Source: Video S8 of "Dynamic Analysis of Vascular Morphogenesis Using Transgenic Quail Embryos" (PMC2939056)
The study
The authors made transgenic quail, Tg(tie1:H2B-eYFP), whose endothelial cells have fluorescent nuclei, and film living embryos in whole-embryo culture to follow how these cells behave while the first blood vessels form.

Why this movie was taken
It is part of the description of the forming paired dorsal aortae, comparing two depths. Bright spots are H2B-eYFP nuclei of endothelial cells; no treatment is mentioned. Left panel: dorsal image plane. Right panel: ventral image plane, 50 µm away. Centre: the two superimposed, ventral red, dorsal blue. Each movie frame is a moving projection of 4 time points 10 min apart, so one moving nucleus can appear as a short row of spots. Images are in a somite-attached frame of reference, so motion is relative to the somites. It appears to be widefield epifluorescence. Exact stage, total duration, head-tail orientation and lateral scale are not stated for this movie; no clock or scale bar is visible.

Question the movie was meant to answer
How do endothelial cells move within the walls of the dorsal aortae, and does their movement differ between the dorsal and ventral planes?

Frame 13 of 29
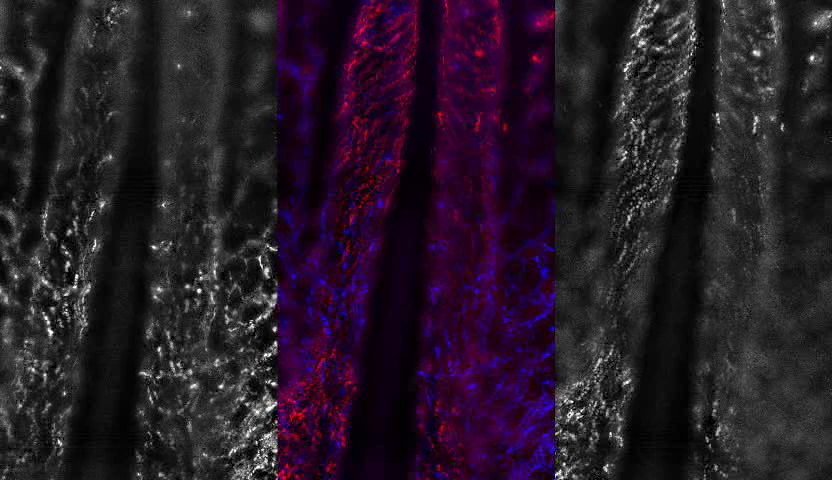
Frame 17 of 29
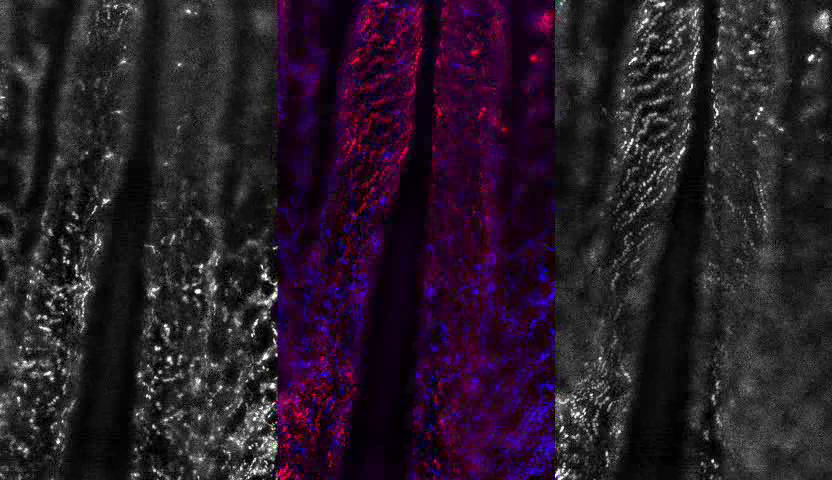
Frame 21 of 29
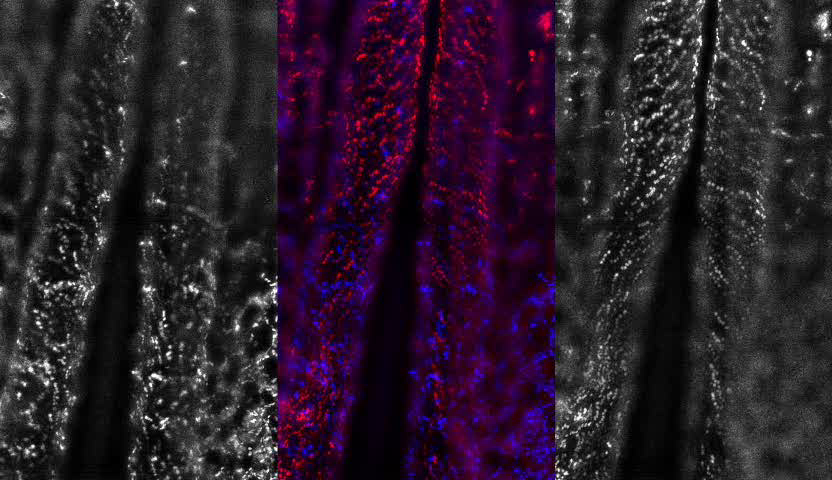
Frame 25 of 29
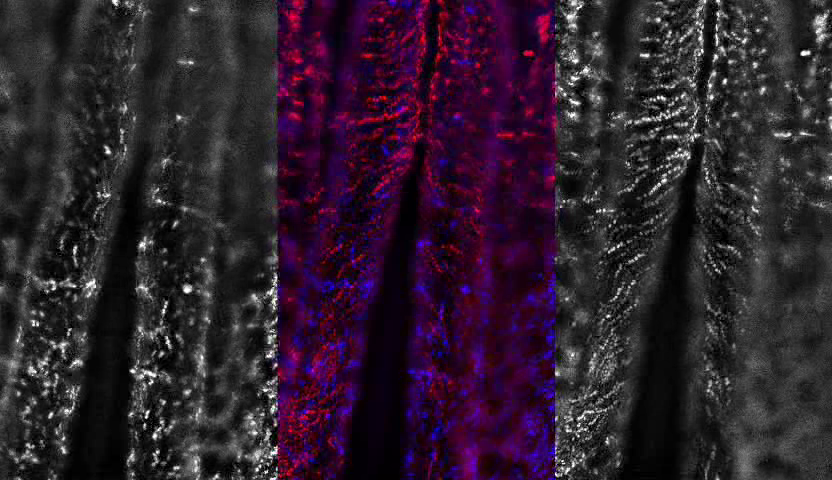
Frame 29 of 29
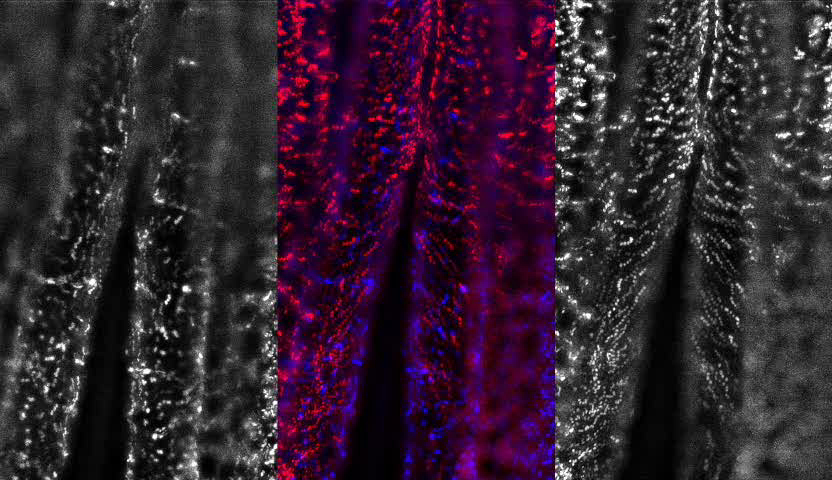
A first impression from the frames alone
Floor cells flow medially faster than the medial wall advances, so the wall may turn over like a tank tread. Seen: from about frame 13, floor nuclei step medially along shared oblique to crosswise rows, while the medial edge itself moves much less and the roof shows no matching medial drift. Inference: the cells must go somewhere. They could pile up, leave the focal plane, or roll up the medial wall. Rolling combined with headward sliding would give a helical path, which would differ from a tube simply carried to the midline. Two planes 50 µm apart cannot show the medial wall between them.

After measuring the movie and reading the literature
Aorta floor cells slide inward, then climb
In forming quail aortae, cells on the vessel floor move inward faster than the inner wall does, and in another movie of the same paper such cells reach the inner wall, as the authors already report under the name 'tractoring'.

The two dorsal aortae form beside the midline and later approach each other. The first reader saw nuclei on the floor of the sharper vessel stepping inward faster than its inner wall advances, and suggested that the wall turns over like a tank tread.

What could not be tested comes first. Video S8 has only two planes, so no cell can be followed from floor to wall. Crowding at the edge could not be measured either: my nuclear counter failed its control.

The observation itself holds. I followed only newly added spots, because each frame superimposes four time points; the method recovered three of three known motions. From frame 13 the left floor moves medially 1.9-3.0 px per frame, clearly in 89 of 90 window-frame pairs; the roof plane averages near zero. The edge advances about 0.5-0.75 px per frame in five of six rows and about 0.9 in the sixth. Correcting by hand for its slant leaves an excess of about 1-2 px. On the right, only two of four edge rows could be followed, at 0.8-1.2 px against a floor speed near 2.4. One correction: the drift is already present, more weakly, before frame 13.

It repeats in Video S7, in six of six windows, though with a smaller margin: floor 2-3 px, edge 0.1-1.7 px. There the roof also moves medially 1-2 px, a weaker contrast than in S8. In the two-photon transverse view of Video S10, floor-origin spheres high in the medial wall rise from 0 of 18 to 10 of 30, while roof-origin spheres low in it stay at two or fewer per side. These are counts, not tracks; the colours were set by starting position, and roof spheres also rise somewhat.

The best account is a one-sided tread: cells from lateral mesoderm feed the floor, cross it, turn up the medial wall and mix with roof cells. For S8 this is an inference. A complete rotation is not supported: outward drift in two of four right-roof windows did not hold up in narrower strips. What drives the movement is untested.

All of this is in the source paper. Its text describes mirror-image helices, ventral cells that redirect dorsally near the midline, and a 'tractoring' motion; Figure 5 plots 1,218 tracks and draws the turn. Figures 3 and 4 concern earlier stages. The authors had largely done the 3D tracking the reader proposed. Only the floor-to-edge ratio is added. Searches found no closer paper.

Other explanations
1. Whole tube merely carried to the midline: floor outpaces the edge and the roof has almost no medial drift. 0.03 as the whole account; the edges do converge as well.
2. Cells pile up at the medial edge or leave the focal plane in S8: untestable here, counter insensitive. S10 argues that at least some climb. 0.09 as main fate in S8.
3. Oblique edge plus headward sliding: explains only about 0.2-0.7 px/frame (hand calculation). Below 0.02 as sufficient.
4. Projection, drift or compression artefact: checks, mirror symmetry, S7 repeat. Below 0.02. Slow z-drift could shift which surface is in focus but would not make nuclei step medially in mirror image on the two sides.
5. Full tread with roof cells returning laterally: about +1 px/frame in 2 of 4 right-roof windows, not consistent in narrower strips (in one strip, y 200-270 and x 165-195, 7 of 9 pairs were lateral, most others were mixed or reversed). 0.03.

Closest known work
Nearest: PMC2939056 (source; opened): the same phenomenon in the same movie, with 3D tracks. What is left as new is only the floor-to-edge speed ratio.
PMC7717972 (opened, passages): avian review; paired aortae move to the midline, somite-derived cells enter the roof and displace splanchnic cells to the floor; cites the source; no tread motion in the passages read.
PMC7986287 (opened, passages): mouse endothelial precursors migrate to the midline; no wall turnover in the passages read.
PMC10495111 (opened, passages): zebrafish somite-derived cells may pass from roof to floor, the opposite direction.
PMC3667859 (search result only, not opened): Tie1-YFP quail, circulating endothelial cells.

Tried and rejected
Onset at frame 13 (drift present earlier). Lateral return flow in the right roof (2 of 4 windows, not consistent in strips). Crowding by spot counts, withdrawn after the counter failed its own control. Right-edge tracking in rows y=100 and 150 of S8: the edge finder jumped, discarded. S7 planes are colour-mixed: its roof also moves medially, 1-2 px/frame in 6 of 6 windows, a weaker contrast than S8; floor bleed-through is a possible but untested reason.

